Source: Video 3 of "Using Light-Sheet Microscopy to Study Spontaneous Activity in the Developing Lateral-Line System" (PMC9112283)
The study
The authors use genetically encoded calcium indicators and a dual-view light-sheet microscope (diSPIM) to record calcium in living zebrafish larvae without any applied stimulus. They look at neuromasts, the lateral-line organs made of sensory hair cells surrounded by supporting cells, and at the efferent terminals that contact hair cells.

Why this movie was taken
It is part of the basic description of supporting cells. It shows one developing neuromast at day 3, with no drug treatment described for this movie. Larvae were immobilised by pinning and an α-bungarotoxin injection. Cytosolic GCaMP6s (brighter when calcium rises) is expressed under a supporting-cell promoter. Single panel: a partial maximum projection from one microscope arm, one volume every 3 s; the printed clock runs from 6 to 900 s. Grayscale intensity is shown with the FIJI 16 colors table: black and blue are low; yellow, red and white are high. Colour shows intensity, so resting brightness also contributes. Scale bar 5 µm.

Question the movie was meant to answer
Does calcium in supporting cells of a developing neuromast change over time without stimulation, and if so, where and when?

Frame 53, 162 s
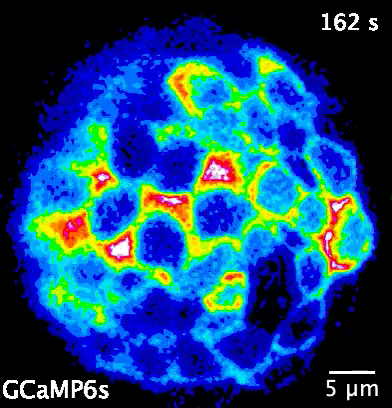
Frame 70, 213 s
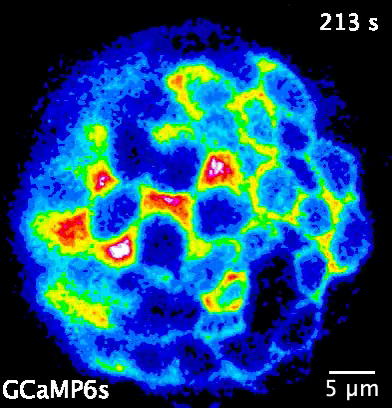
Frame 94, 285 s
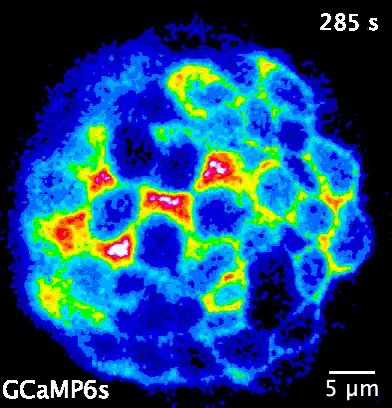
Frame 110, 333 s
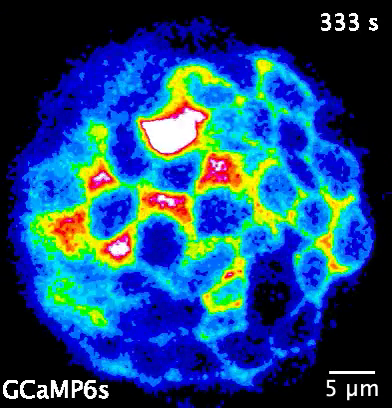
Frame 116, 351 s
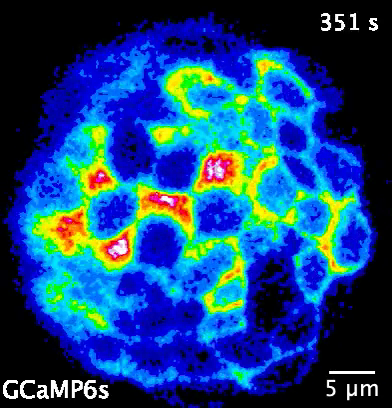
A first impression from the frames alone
Small firings stay in the process touching hair cells, while large ones invade the rest of the cell. Seen: at 108 and 234 s only the compact wedge saturates. At 333 s the saturated area is far wider and includes the lobe. At 705 s it covers wedge plus lobe around a dimmer pocket. The leading edges at 183 and 441 s are confined to the wedge, and at 336 s the area is already shrinking back to it. Inference: the process beside the hair cells may be the trigger zone, with release failing or succeeding to invade the soma, so event size would be all-or-none by compartment instead of graded. The notes explain size by store refilling only. Saturation and thickness could mimic this, because the thickest or most sensor-rich part crosses the display ceiling first and leaves it last.

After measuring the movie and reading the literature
Display ceiling makes small supporting-cell firings look local
In one supporting cell of a zebrafish lateral-line organ, weaker calcium firings look confined to the part beside the hair cells, but the rest of the cell rose detectably in 9 of 12 clean weaker firings and its share did not depend on firing size, so the apparent all-or-none spread is mostly made by the display's brightness ceiling.

The tests that would settle this (unsaturated volumes, a sparse label, faster imaging) cannot be run on this movie. What follows concerns one cell in one neuromast.

The reader proposed that weak firings stay in the wedge of a supporting cell beside the hair cells, while strong ones invade the rest of the cell in an all-or-none way. The picture behind it is real: usually only the wedge turns white, and in three large firings a lobe above it does too. The dim pocket in the lobe looks like a nucleus ringed by cytoplasm continuous with the wedge, so the lobe is probably the soma of the same cell. That is inferred. The ringed cell above hardly responds.

White only marks the display ceiling. Converting colour to intensity levels gave 15 firings free of neighbour activity. After subtracting pixels at the same distance outside the cell, the lobe rose by more than three noise SDs in 12 of 15, and in 9 of the 12 weaker ones. The key test is whether the lobe's share grows with firing size, as invasion past a threshold requires. With clipping allowed for, it does not: correlation 0.06, slope 0.99, n=15. The three large firings sit at 0.78, 1.00 and 1.09 of the lobe signal expected from scaling up small ones.

Several measurements go against simple scaling. Only 8 of 15 firings lie within a quarter of prediction, and 6 fall below 0.75. Early firings reach 0.71 of prediction and later ones 1.05. Of six firings with no pixel at the ceiling, three show no lobe rise above 3 SD, and only 3 of the 12 weaker firings exceed the highest quiet-period excursion. At frame 109 the wedge is up while the lobe is nearly flat, but the lag is not significant overall (p=0.11). A head start in the wedge, an overlying bright rim early on, or sensor non-linearity could each produce this; none was tested. Gated spread is therefore unlikely but not excluded.

In Movie 4 one comparable cell fires once. Its soma-to-process ratio is high only while the process is clipped (0.86, against 0.40 at onset and 0.31-0.35 in decay). It offers no weak firing.

The source paper already shows the biological core in another cell: activity starts in the upper part, is strongest there and fills the cell within 0.5 s (Supplementary Figure 4). Apical starts are known in mouse support cells, and fading before the soma in astrocytes. The trigger-zone half of the idea is plausible and ordinary; the all-or-none half is not supported.

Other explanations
1. Threshold invasion of the soma (the reader's reading), 10%. For: three firings have lobe rises of 6.6-8.6 levels against 3.3 or less in the rest; 6 of 15 clean firings fall below 0.75 of scaling; 3 of 12 weaker clean firings lack a lobe rise above 3 SD. Against: no growth of lobe share with size (rho 0.06); decay frames 111 and 148 fill the gap (lobe 4.1 and 5.0); weaker early share follows recording time, not size. With 15 firings and a clipped wedge, bimodality was not tested.

2. Lobe belongs to another cell, about 8%. For: no single-cell label; partial projection. Against: ring continuous and co-active with the wedge; the ringed cell above barely responds.

3. Optical spill only. Against: rises are measured after subtracting matched outside pixels; the far lobe exceeds them several-fold in most firings. Cannot be excluded for the weakest (frames 14, 109, 276).

4. Sensor non-linearity (established knowledge): would under-report weak soma calcium. Not separable here.

5. Projection masking: a bright rim lay over the upper lobe early (level 7-9), which could explain the low early share; untested.

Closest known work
Nearest: PMC9112283 (source, passages and figures opened): same tissue and sensor, apical start, larger apical signal, one event plotted. Left over here: a size series in one cell showing no size dependence of the soma's share, which is a check on the movie, not a new finding.
PMC8455828 (passages opened): mouse cochlear and vestibular support cells; transients start apically and travel at about 25 µm/s.
PMC6830339 (passages opened): Deiters' cells, spontaneous calcium measured separately in soma and phalangeal process with a subcellular difference; other cell type.
PMC11089000 (passages opened): hippocampal astrocytes; some events start in processes and fade before the soma, called thresholding. Closest to the reader's mechanism.
PMC8806189 (passages opened): Müller glia; process events independent of the stalk.
PMC13237392 and PMC7612129 (passages opened): nothing found on confined supporting-cell events.
PMC7015667 (abstract only): P2RY1 in cochlear supporting cells.

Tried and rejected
Drift and repeated frames. Spill as sole source of lobe signal (rejected for most firings; not for the weakest). Onset lag as a general rule (clear at 109, weaker at 60 and 146, absent at 66 and 76; p=0.11). Rising lobe share with firing size (not found: rho 0.06, n=15; the same measurement does detect the early/late difference, medians 0.71 and 1.05). 'Lobe rises in every firing' was my own stronger claim; it was narrowed to 9 of 12 clean weaker firings. Four of 19 peaks were excluded for neighbour firing. Movie 4: soma/process ratio 0.40 at onset, 0.85-0.87 at the clipped plateau, 0.31-0.35 in decay, no extra lag at 5 s sampling; small rises at frames 156-170 came from neighbours and were discarded.

